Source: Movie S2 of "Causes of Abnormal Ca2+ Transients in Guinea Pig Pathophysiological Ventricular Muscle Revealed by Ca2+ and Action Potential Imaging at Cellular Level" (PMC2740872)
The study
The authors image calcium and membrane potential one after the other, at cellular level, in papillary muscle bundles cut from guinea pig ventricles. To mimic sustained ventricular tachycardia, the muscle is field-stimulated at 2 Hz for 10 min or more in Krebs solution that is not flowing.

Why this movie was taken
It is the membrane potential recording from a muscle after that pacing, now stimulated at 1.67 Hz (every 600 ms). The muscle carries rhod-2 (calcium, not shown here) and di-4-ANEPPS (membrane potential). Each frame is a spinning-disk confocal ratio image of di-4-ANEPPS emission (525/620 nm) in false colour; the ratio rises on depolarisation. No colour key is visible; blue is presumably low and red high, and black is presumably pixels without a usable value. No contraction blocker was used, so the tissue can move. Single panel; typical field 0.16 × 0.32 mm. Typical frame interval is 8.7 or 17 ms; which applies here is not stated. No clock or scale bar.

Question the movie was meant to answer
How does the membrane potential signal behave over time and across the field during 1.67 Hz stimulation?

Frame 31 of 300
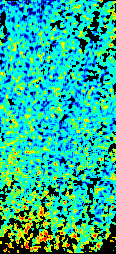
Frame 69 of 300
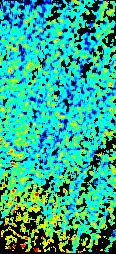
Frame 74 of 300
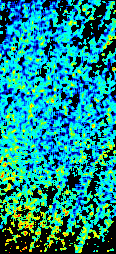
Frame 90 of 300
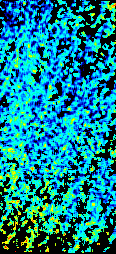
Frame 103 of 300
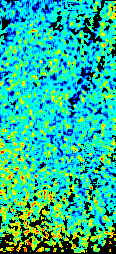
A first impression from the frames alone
Concordant electrical alternans in which the short action potential goes with the strong contraction. Seen: eight upstrokes about 36 frames apart. Half-repolarisation comes at about 140 ms in odd beats and 180 ms in even beats. Odd beats move the muscle 60-70 µm, even beats only 10-15 µm, and the order never slips. Known: a large calcium release can shorten the action potential by inactivating L-type channels, or lengthen it through sodium-calcium exchange. Inference: the short/strong pairing suggests that the shortening effect (negative calcium-to-voltage coupling) dominates after pacing in still solution. In models, this sign can make uniform alternans break into out-of-phase regions, yet this field stays in phase. Movement stands in for calcium here.

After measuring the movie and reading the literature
Strong heartbeats had the shorter electrical signal
In one fatigued strip of heart muscle, every second beat contracted strongly but had a shorter electrical signal than the weak beat after it; this is real, but the authors had already measured and reported it.

The tests that would settle the cause, simultaneous calcium and voltage with motion blocked or drugs, cannot be run here. What can be checked is the pairing, in one muscle and eight beats.

After pacing in still solution, this papillary muscle fires on every 600 ms stimulus but releases much calcium and contracts strongly only on every second one. All 4 strong beats have shorter action potentials than all 4 weak ones, 128 against 188 ms at half repolarisation. Strong beats slide the tissue about 80 um. Weak beats add a separate shift of 10-11 um in 4 of 4, as the first reader said.

Movement distorts the ratio: the baseline sinks after each strong beat. Correction lowers the difference from 60 to 41-47 ms, so the effect is inflated but probably not created by movement. Strong and weak beats separate completely four frames after the upstroke, when the strong-beat tissue has moved only 2-4 pixels, not earlier. The weak beat starts while the muscle is still returning, so no comparison is free of motion.

Movement is a fair stand-in for calcium: in Movie S1, 4 of 4 large calcium rises precede the same slide. The recordings were sequential, so calcium and voltage are linked only by motion phase, as the authors say.

The cause is inferred. Calcium-dependent inactivation of L-type channels is the leading candidate, and the same pairing was explained so in rabbit hearts. Three figure readings limit it. Just before, the same muscle had calcium transients with action potentials of about 195 ms (by eye), so recovery time also matters. Two neighbouring cells in a still muscle alternate in calcium without evident alternation of duration, although electrical coupling could hide it. Another muscle has the opposite pairing. That makes 1 of 3 alternating muscles shown. I put negative coupling at about 0.5 and restitution at 0.3. A field of 0.3 mm staying in phase is expected in coupled muscle and says little about the models.

The source paper already reports the finding: 148 ms with big release, 188 ms with lesser release, named action potential, calcium and mechanical alternans, with synchronised cells, and plots it in Fig 2A-c. Its introduction mentions calcium inactivating the channels. Only the label negative coupling and the link to spatial models are added, and both are in print elsewhere. The observation is sound and not new.

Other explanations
1) APD restitution, about 0.3 as main cause: short beats follow the shorter diastolic interval (about 412 v 472 ms, 600 minus APD50), near a prolonged refractory period (every second stimulus captured at 2 Hz). For: about 195 ms APs at the roughly 800 ms interval in Fig 2A-b. Against: large calcium sits on the short AP, whereas purely voltage-driven alternans with the usual positive AP-to-calcium coupling predicts the reverse. No restitution curve exists. 2) Motion artefact in the ratio, about 0.1 as the whole cause: accounts for about 20-30% on linear correction; a non-linear artefact or focal shift cannot be excluded. Against: 41-47 ms remains, separation begins at 2-4 px of movement, and the control muscle, which also moves, shows no such undershoot. 3) Beat-to-beat calcium-activated or KATP current, about 0.1: the authors raise KATP only for general shortening; untested. 4) Changing black mask: present but fixed and tissue-following boxes agree.

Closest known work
Nearest: PMC2740872 (source, opened), same muscle, movie and pairing, already quantified. PMC6933003 (opened at passages): AP/calcium-discordant alternans in NS5806-treated rabbit hearts, attributed to negative coupling, gone with verapamil; 4 of 20 hearts AP/calcium discordant at baseline; differs in species, drug and scale. PMC3877395 (passages): model; negative coupling gives Turing-like spatial discordance. PMC11466891 (passages): rabbit myocytes, calcium transient damps AP alternans through L-type current. PMC9981424 (passages): guinea pig AP and calcium alternans with IKr block; the short-AP/large-calcium pairing did not appear there. PMC4357036 (passages): ischaemic rabbit APD alternans, nothing found on calcium or contraction. PMC10209431 (no word matches; abstract only). Left as new: nothing in the observation.

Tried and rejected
First tracking hit its search limit on strong beats and was replaced. My earlier statement that no separate even-beat twitch could be isolated was wrong: it is there in 4 of 4 even beats, 10-11 um. My earlier statement that repolarisation differs before odd-beat movement was too strong: full separation starts at 2-4 px of movement. Mask, fixed-field and linear-motion artefacts did not remove the alternation but shrank it. Opposite-phase regions not convincingly found: 2 of 24 noisy squares. No duplicated frames.

